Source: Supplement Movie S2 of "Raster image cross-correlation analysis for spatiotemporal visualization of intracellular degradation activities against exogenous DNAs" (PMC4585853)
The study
The authors microinject fluorescent DNA into the cytoplasm of living cultured cells and use dual-colour raster image cross-correlation spectroscopy to map where and when it is intact or cut, comparing two cell lines, MEF and HEK293.

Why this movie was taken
It is the HEK293 recording. The probe is a linear 30-bp double-stranded DNA with ATTO488 (green) on one 5′ end and ATTO647N (red) on the other, injected into an interphase cell. Left: confocal image, green and red merged, so overlap looks yellow to orange. Right: map of relative cross-correlation amplitude (RCA), the fraction of probe carrying both dyes, computed in small overlapping square regions. Red means high RCA (more intact), blue means low; brightness follows fluorescence intensity. Correlations are averaged over 10 images. Printed clock 0.0 to 22.3 min, about 0.6 min per frame, starting just after injection. Scale bar 5 µm.

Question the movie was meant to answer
What happens over time to the location and intactness of DNA injected into the cytoplasm of a HEK293 cell?

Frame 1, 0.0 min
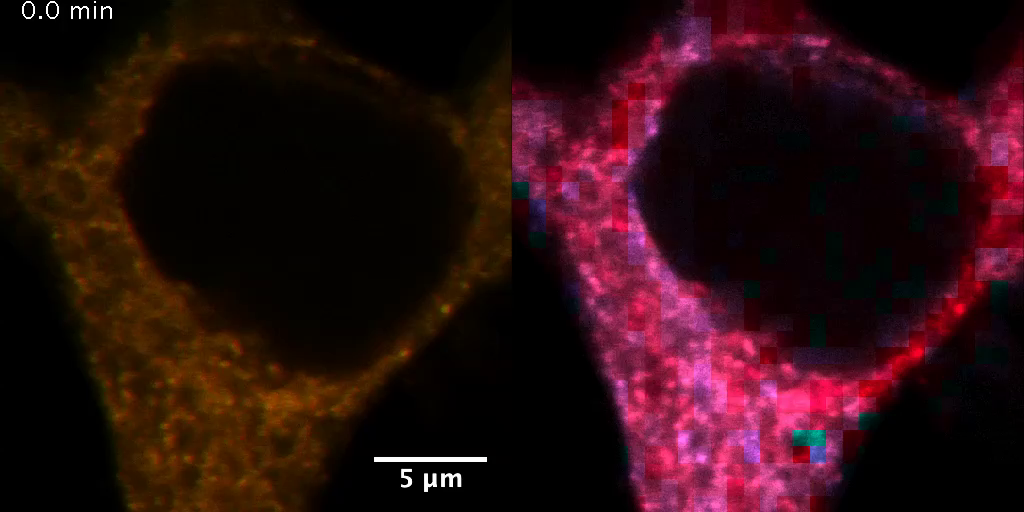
This HEK293 cell is handling foreign DNA where DNA does not normally belong, in the cytoplasm. Cells defend this compartment with nucleases; in other work, the exonuclease TREX1 degrades cytosolic DNA, while sensors such as cGAS detect it. The probe, a 30-bp duplex of roughly 20 kDa, is small enough that it could in principle diffuse through nuclear pores unless something holds it back. Because its two dyes sit on opposite strands at opposite ends, cutting or strand separation would let ATTO488 and ATTO647N move independently and lower the RCA. The experiment therefore follows both where the DNA goes and whether it survives.

At the start, the DNA is cytoplasmic and largely intact. Both dyes fill the cytoplasm, including its thin rim around the nucleus, and RCA is high almost throughout, with moderate values in places. The few low-RCA squares are probably noise, as are the values inside the nucleus, where there is almost no signal.

The large nucleus excludes nearly all the probe, so free diffusion has not equalised the compartments. The DNA is also unevenly spread, concentrated in small puncta around darker spaces that are probably organelles. Some of it is probably bound to cytoplasmic proteins or membranes, which could explain its retention.

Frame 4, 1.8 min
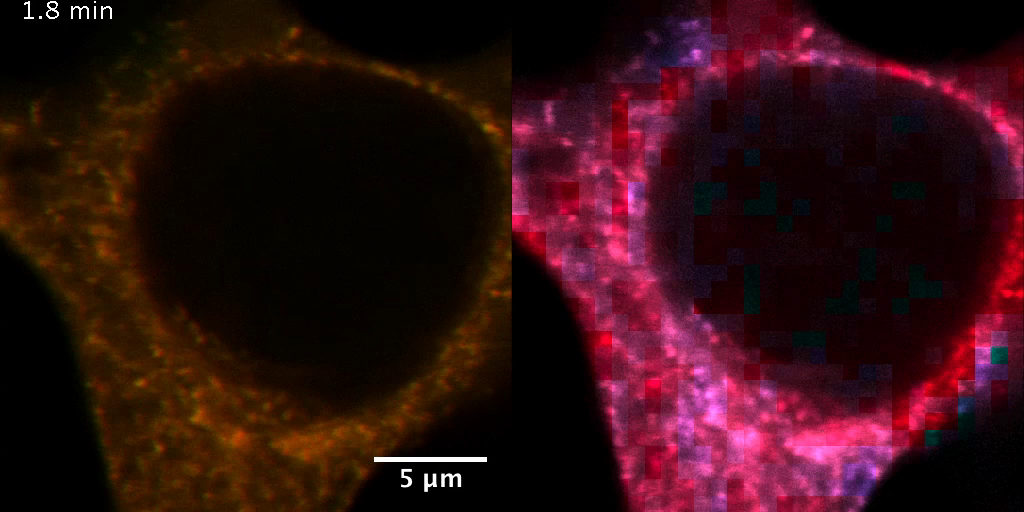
The cell is still holding the DNA in its cytoplasm, and most of the DNA remains intact. Nearly two minutes in, the two dyes still overlap, and RCA is high through most of the cytoplasm and in the thin rim beside the nucleus. Any nuclease activity has therefore not yet separated many dye pairs. The low-RCA spot below the nucleus disappeared, which supports reading it as noise. New low values sit mainly at the shifting cell margin, where movement and weak signal make the correlation unreliable.

The nucleus still excludes the probe while its angular profile becomes progressively rounder and larger. The cell may be relaxing after the mechanical and volume shock of injection, but its softer nuclear edge means a focus shift could also contribute. The probe now looks more punctate in parts of the cytoplasm, especially to the left of the nucleus. Because these puncta carry both dyes, they probably contain bound or clustered intact DNA rather than separated fragments.

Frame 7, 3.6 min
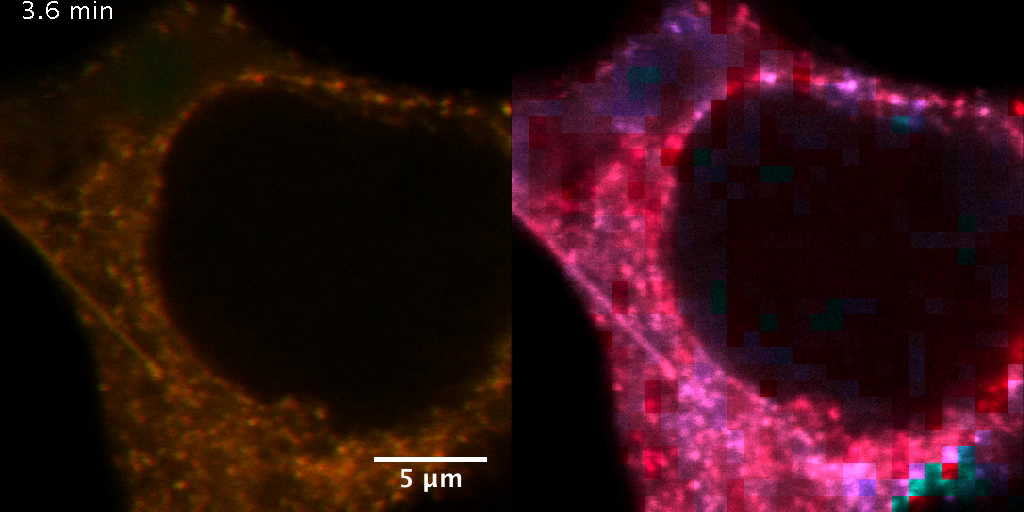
The cell is changing shape around DNA that remains mostly cytoplasmic and intact. The nucleus shifts together with the surrounding cytoplasm, and its upper side flattens and dips slightly as the adjacent cell edge draws inward, so the rounding noted earlier did not continue. Cortical tension or movement of the whole cell could explain this. Both dyes inside the nucleus rise from about 6% of cytoplasmic brightness at the start to about 12%, which could be slight entry or out-of-focus light. A straight strand carrying both dyes appears near the left margin and sharpens. It could be DNA lining a membrane fold or a cytoskeletal bundle under tension, but no marker identifies it.

Most cytoplasmic puncta still carry both dyes with high RCA, as expected for bound, intact probe. Low values at the lower right follow the advancing cell edge, so movement probably produces them. The exception is a diffuse patch above and to the left of the nucleus with lower RCA. ATTO488 there is only about as bright as in the pale cytoplasm around it, but ATTO647N drops to roughly half, so the patch lacks ATTO647N. It could hold fragments separated from ATTO647N, or be a compartment the DNA barely enters, with autofluorescence or free dye inside.

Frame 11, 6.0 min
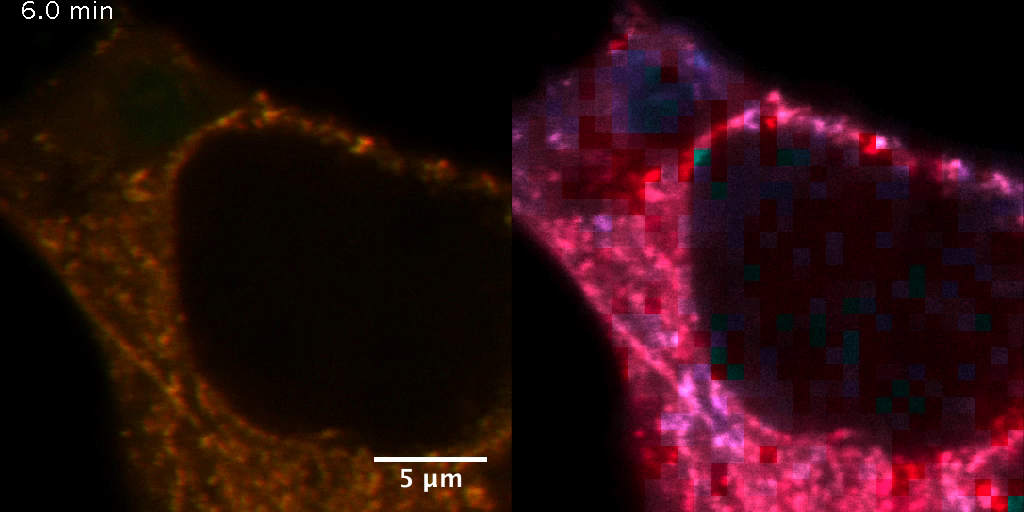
The cell still holds the probe mostly in its cytoplasm and mostly intact. Six minutes in, RCA remains high through most of the cytoplasm. The moderate values below the nucleus have become more uniformly high, and the low patches at the lower right and in the upper rim are nearly gone, so there is no sign of progressive cutting there. The nucleus is no longer quite empty: both dyes reach about 13 to 14% of cytoplasmic brightness, and faint darker areas that could be nucleoli begin to show, which favours real entry of a little probe over haze alone.

Nucleus and cytoplasm keep shifting together by a micrometre or two, which could be cell movement or stage drift. However, the upper cell edge straightens and the nucleus flattens beneath it, a real change in shape that cortical tension could produce. The dye-bearing strand persists, and further strands now run beside the nucleus near its lower end, probably tensed cytoskeletal bundles or membrane folds.

The ATTO647N-poor, low-RCA patch now has a rounded outline about 4 µm across and moves with the cell. Free fragments should disperse within seconds, so this is probably a compartment that ATTO647N-labelled DNA barely enters. Its ATTO488-channel signal could be cleaved probe, loose dye or autofluorescence.

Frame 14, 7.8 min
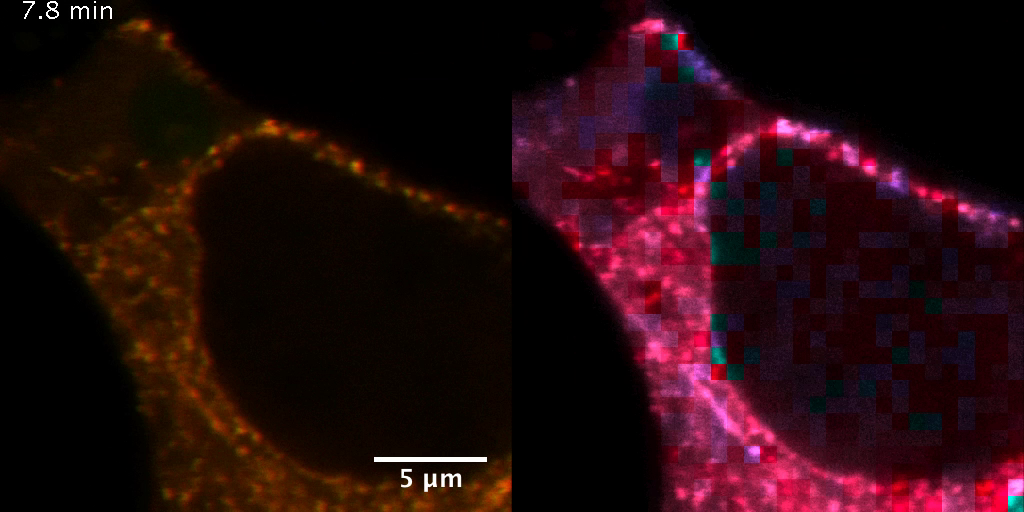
The cell keeps most of its DNA cytoplasmic and intact while the cytoplasm around it reorganises. RCA stays high in the granular region beside and below the nucleus. A little dye continues to enter the nucleus: ATTO647N there reaches about 15% of cytoplasmic brightness and ATTO488 about 14%, while rounded areas that look like nucleoli stay darker. Out-of-focus cytoplasm would not outline nucleoli, so part of this signal probably lies in the nucleoplasm. New low-RCA values along the left nuclear edge probably arise from the envelope moving across the averaging squares, so they do not show cutting at nuclear pores.

Nucleus, cytoplasm and cell margins mostly shift together by about 1 to 2 µm, as in cell movement or drift. The straight strand near the left margin fades, while the one hugging the lower nucleus remains, so the first has probably relaxed or left focus. The granular perinuclear cytoplasm now ends sharply against a paler area, where short, curved, dye-bearing structures appear. These could be membranes or elongated organelles with bound probe, but nothing identifies them.

The ATTO647N-poor patch keeps its rounded outline and low RCA, supporting a confined compartment over free fragments.

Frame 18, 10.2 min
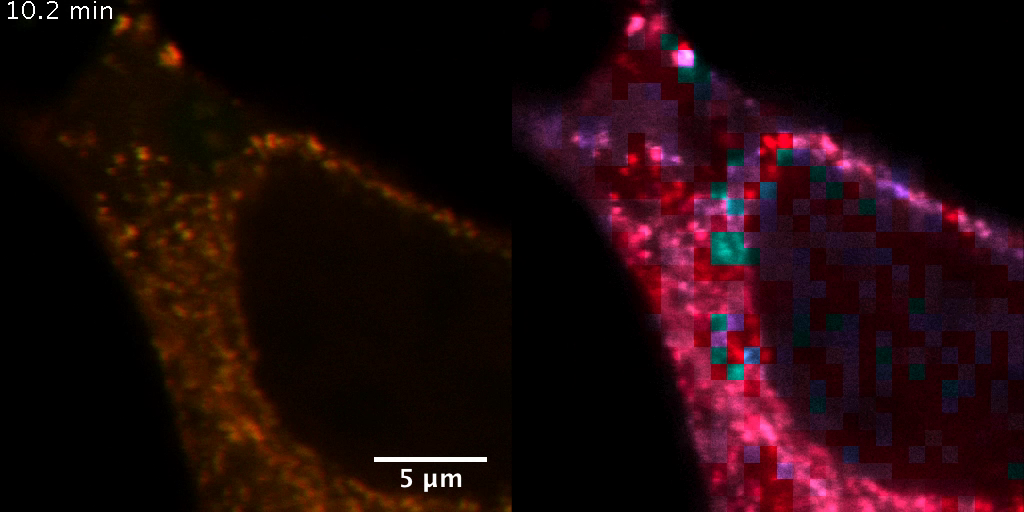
The cell is gathering its DNA into more discrete dots at the periphery while a small dye pool builds up in the nucleus, with no convincing sign of widespread cutting in the cytoplasm. The boundary between granular perinuclear cytoplasm and the paler area breaks up, and separate puncta now ring dark, organelle-sized spaces there. A few larger clumps stand out at the upper cell edge. Most puncta carry both dyes with high RCA, so they probably hold intact DNA, as protein-bound clusters or on or in vesicles, though a small focus change could also sharpen them.

Nuclear ATTO647N rises to about 19% of cytoplasmic brightness, with nucleolus-like areas left dark, while nuclear ATTO488 stays almost flat. Intact duplex should bring in both dyes, so ATTO647N-bearing fragments or freed dye are probably entering: a hint of slow cleavage, although ATTO488 bleaching also lowers its share.

Nucleus and cytoplasm move together by about 2 µm, but the low-RCA squares stay put as the cytoplasm slides over them. A real nuclease site should travel with the cell, so this strengthens the motion-artefact explanation.

The strand beside the lower nucleus dissolves into puncta or leaves focus. The ATTO647N-poor patch travels with the cell but shrinks from about 4 to 3 µm as puncta appear across it, and its RCA is no longer consistently low.

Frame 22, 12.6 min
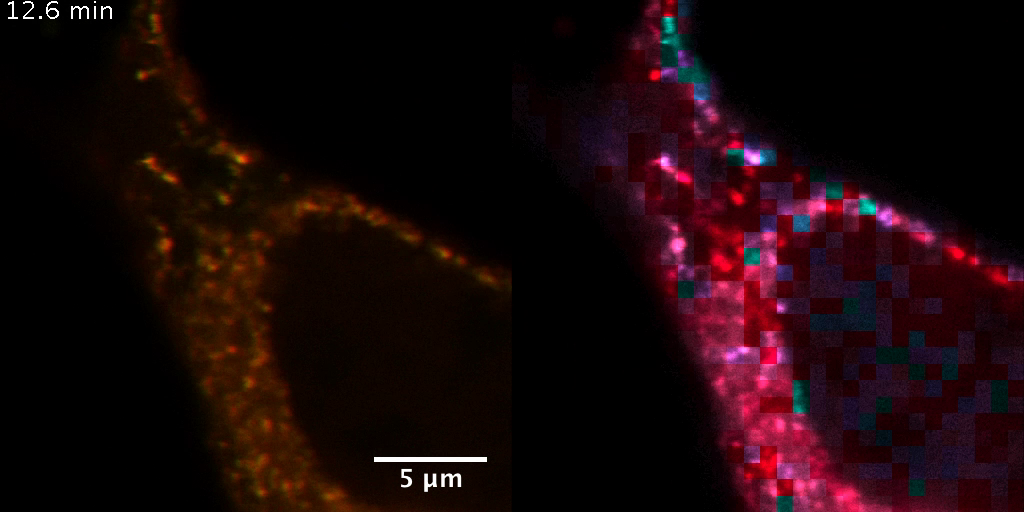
The cell still keeps most probe in its cytoplasm, but away from the nucleus the probe is splitting more clearly into discrete structures. The peripheral cytoplasm loses diffuse signal, leaving puncta and short rods around dark spaces, most carrying both dyes. They may be vesicles or elongated organelles with bound probe. The perinuclear cytoplasm stays finely granular with mostly high RCA. Nuclear ATTO647N reaches about 23% of cytoplasmic brightness around dark nucleolus-like areas, and ATTO488 only about 17%, so the ATTO647N-biased entry continues.

The cell body is pulling away from its upper extension. Nucleus and perinuclear cytoplasm move together by about 2 to 3 µm, yet the extension stays almost in place and narrows, and the upper edge bends inward. Stage drift would have moved both, so the extension is probably anchored to the substrate. This stretching would thin the periphery and may help to explain its lost diffuse signal, as may focus.

A clump at the upper edge becomes richer in ATTO647N while its RCA drops, then gives way to smaller puncta along the margin. This could be local dye separation, but one moving aggregate can also distort the correlation.

The low-RCA block beside the nucleus stays put, then largely vanishes, further evidence against a nuclease site. The ATTO647N-poor patch is now nearly lost among puncta, so its content remains unresolved.

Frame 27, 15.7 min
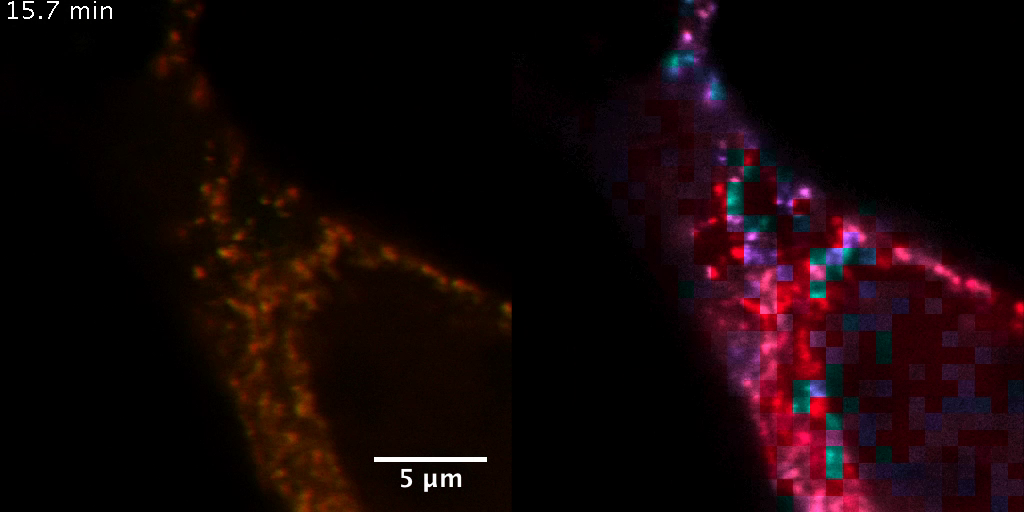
The cell is now collecting probe onto discrete structures beside the nucleus as well as at its periphery. The finely granular perinuclear cytoplasm coarsens modestly into dots and short, curved threads with darker gaps, beginning around 12 to 13 min and recurring after 14.4 min. Probe is probably binding elongated organelles or membranes, though focus may contribute. ATTO647N is hydrophobic and sticks strongly to lipid bilayers in model membranes, whereas ATTO488 barely does (PMC3913624), so the dye itself could promote this binding.

Most threads still carry both dyes at high RCA. I would qualify my earlier reading of puncta as intact DNA: separated dyes riding on one moving organelle could also correlate. RCA becomes moderate along the outer perinuclear cytoplasm and toward the upper extension, where ATTO647N-rich clumps appear. That could be early cutting, but dimming and ATTO488 bleaching remain alternatives.

The nucleus keeps filling slowly as it shifts about 2 µm with its cytoplasm: ATTO647N reaches about 27% of cytoplasmic brightness and ATTO488 about 20%. The nucleoplasm is brighter away from the envelope than beside it and nucleoli stay dark, which haze from the cytoplasm would not produce. Low-RCA squares at its upper corner appear before cytoplasm slides over them, so they are not convincing nuclease sites.

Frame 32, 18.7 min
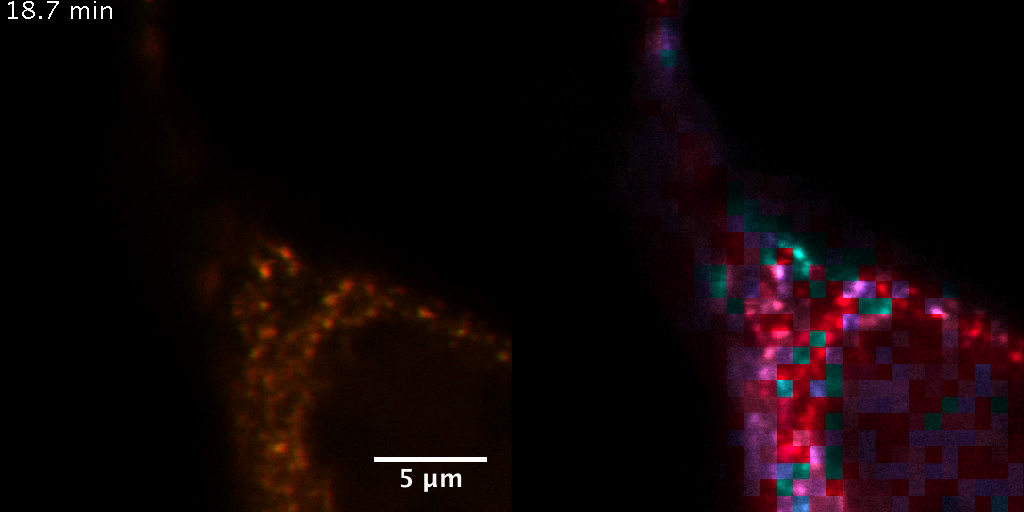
The cell still holds most of the remaining probe on discrete perinuclear structures, while the upper extension loses its bright clumps. They blur by 16.3 min and later almost disappear, so that region has probably thinned or left focus rather than cleared its DNA. The extension remains anchored as a strand only 1 to 2 µm wide while nucleus and nearby puncta move about 2 µm farther from it, as a cell body stretching its tail would. The fine threads beside the nucleus shorten into dots, and the rim above the nucleus breaks into separate puncta, perhaps through organelle rearrangement.

From 16.9 min, low RCA recurs in the punctate cluster above the nucleus and roughly follows its movement. That makes local dye separation more plausible than at earlier stationary sites, and some dots look ATTO647N-rich, but moving organelles at a cell edge remain an alternative. RCA also falls to moderate values in parts of the outer perinuclear cytoplasm, consistent with partial cutting, dimming or bleaching.

The nucleus now contains a definite minor pool: ATTO647N is about 31% of cytoplasmic brightness and ATTO488 about 22%, and nucleoli stay dark. The lower ATTO488 share than in the cytoplasm suggests separated ATTO647N more than intact duplex. The signal is still too weak for its patchy RCA to be trusted.

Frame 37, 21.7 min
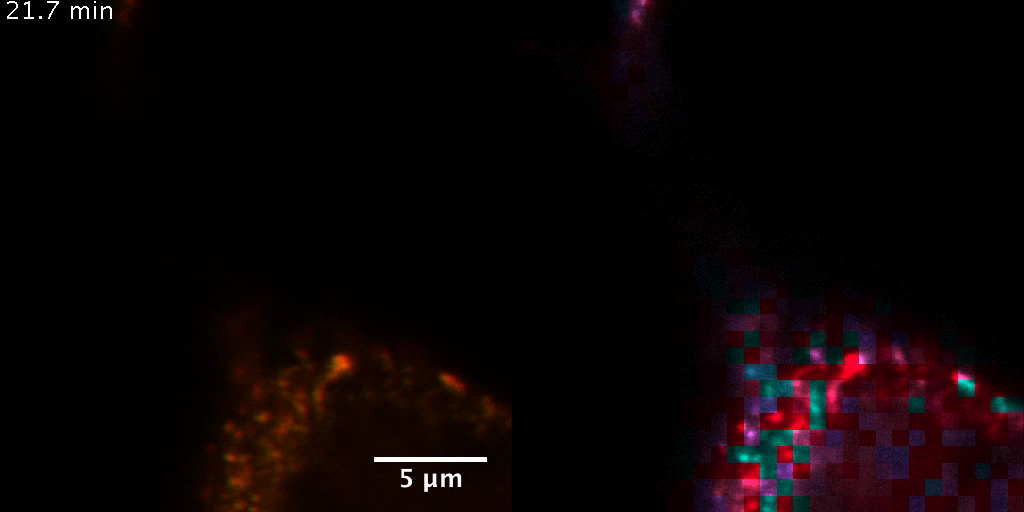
The cell keeps most of its remaining probe in the cytoplasm, now concentrated in fewer, brighter structures. At the upper corner of the nucleus, a dye-bearing clump grows from 19.3 min, and by 21.7 min it continues into a curved tail along the nuclear edge. Probe-bearing organelles or aggregates have probably gathered there. Meanwhile, the cluster above the nucleus blurs away and the upper extension nearly vanishes. Puncta along the upper rim also spread over a less sharp nuclear edge, so movement out of focus is more likely than DNA clearance. The nucleus stays partly filled, with ATTO647N near 30% of cytoplasmic brightness and no further clear rise, although only its upper part is still visible.

Low-RCA squares now cover about a quarter of the cytoplasm in view, but the sizeable low region present from 19.9 min stays nearly still while the cell slides about 2.5 µm. The growing clump swings from low RCA at 20.5 min to high at 21.7 min, which cutting could not reverse. Low RCA also leaves the upper cluster before it fades, weakening my earlier case for dye separation there. Partial cutting remains possible, but these RCA changes cannot show it.

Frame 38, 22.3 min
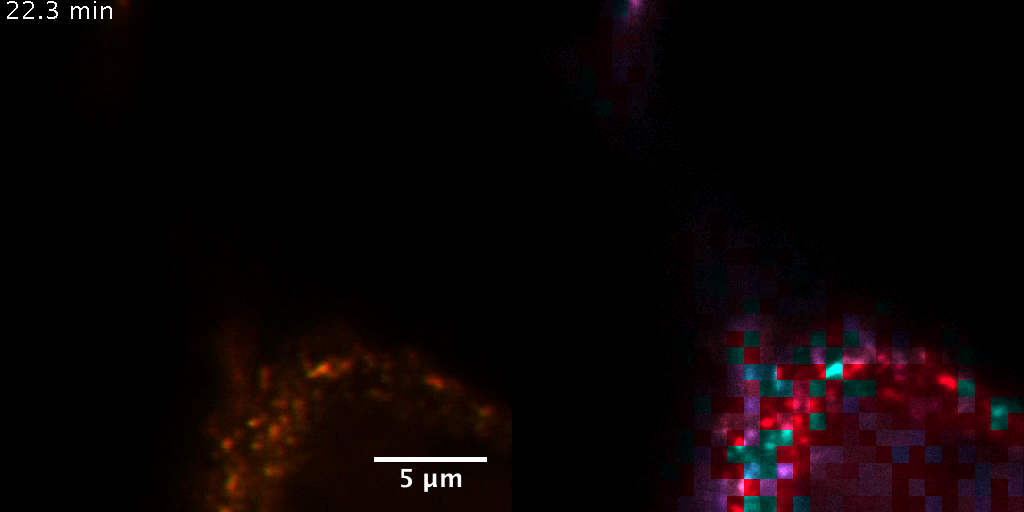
The cell ends the recording with most of its remaining probe on discrete perinuclear structures and a minor pool in the nucleus. The clump at the upper corner of the nucleus loses its compact head and curved tail and becomes a short string along the nuclear edge, so it was probably a transient grouping of moving organelles or aggregates, or part of it left focus. Puncta crossing the upper nucleus now add out-of-focus light there, but the nuclear signal had built up gradually around dark nucleoli long before, so it is not all haze.

The cell slides another 0.5 to 1 µm, and RCA again fails to travel with the structures. Part of the corner clump turns low on reaching a new square, while the clump along the upper rim turns high after leaving a low square that stays low without it. These flips reflect position, so they are not evidence of cutting.

Over 22 minutes, this cell redistributes much of the probe onto cytoplasmic puncta, with RCA high in most of the area throughout, and slowly lets ATTO647N-biased signal into its nucleus. There is no clear wave of degradation, but that nuclear signal probably reports limited release of labelled fragments or dye.

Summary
This HEK293 cell keeps most of a foreign 30-bp DNA in its cytoplasm, moves it from a spread pool onto discrete structures, and slowly lets a minor, ATTO647N-biased signal into its nucleus. Cytosolic nucleases could cut the DNA and lower RCA, whereas binding to proteins or membranes would hold it in place. At 0.0 min, both dyes fill the finely granular cytoplasm with mostly high RCA, and the nucleus is nearly empty. By 6.0 min, dye-bearing strands run through the cytoplasm and the nucleus has flattened beneath the cell edge. From 10.2 min, separate puncta ring dark, organelle-sized spaces at the periphery, and nucleoli stand out dark in a filling nucleus. After 12 to 15 min, the perinuclear cytoplasm also coarsens modestly into dots and threads. Cell body and nucleus move about 14 µm away from an extension that stays anchored and thins, so this is movement of the cell, and late frames sample less of the original cytoplasm.

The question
Most probe stays cytoplasmic, but exclusion from the nucleus is not complete. Nuclear ATTO647N rises from about 6% of cytoplasmic brightness at 0.0 min to 13% at 6.0, 19% at 10.2 and 31% at 18.7 min, then levels off. After 3.6 min, nuclear ATTO488 barely rises. Within the cytoplasm, the probe becomes punctate from 10.2 min onward. Intactness is answered only partly. High RCA covers about 92% of the cytoplasm at 6.0 min, 82% at 12.6 and 60% at 22.3 min, arguing against rapid, widespread cutting. Low squares stay fixed while the cell slides through them, so the late fall is largely unreliable, and dimming and bleaching add to it. In the companion MEF recording, RCA is lower from the start and nuclear ATTO647N exceeds the cytoplasmic level within a minute, so this HEK293 cell appears much slower. Dyes carried on one organelle could still mask cutting, and signal loss does not show that DNA was destroyed.

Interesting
1. Nuclear signal gains ATTO647N but little ATTO488. Short DNA enters nuclei readily in permeabilised cells (PMC4491651), so most of this duplex, about 20 kDa, is probably held by cytoplasmic binding while released ATTO647N-bearing fragments or dye pass the pores. I am confident of the rise, less of the cause, because ATTO488 also bleaches. A nuclease-resistant probe, swapped dyes and injected free dye would test this.

2. The probe gathers on puncta and threads, perhaps organelles, autophagic vesicles or protein-DNA condensates. I am fairly sure of the redistribution, although focus may exaggerate it, but unsure of the identity. ATTO647N binds lipid bilayers strongly and ATTO488 hardly at all (PMC3913624), so the dye may drive it. Mitochondrial, lysosomal, LC3 and cGAS markers would help.

3. A rounded patch about 4 µm across, poor in ATTO647N but with ordinary ATTO488 signal, travels with the cell from about 3.6 to 10.2 min, then shrinks among puncta. It could be a vacuole-like compartment with autofluorescence, loose dye or cleaved probe. I am moderately sure it is confined. Uninjected cells, a nuclease-resistant probe and a lysosome marker would distinguish these.

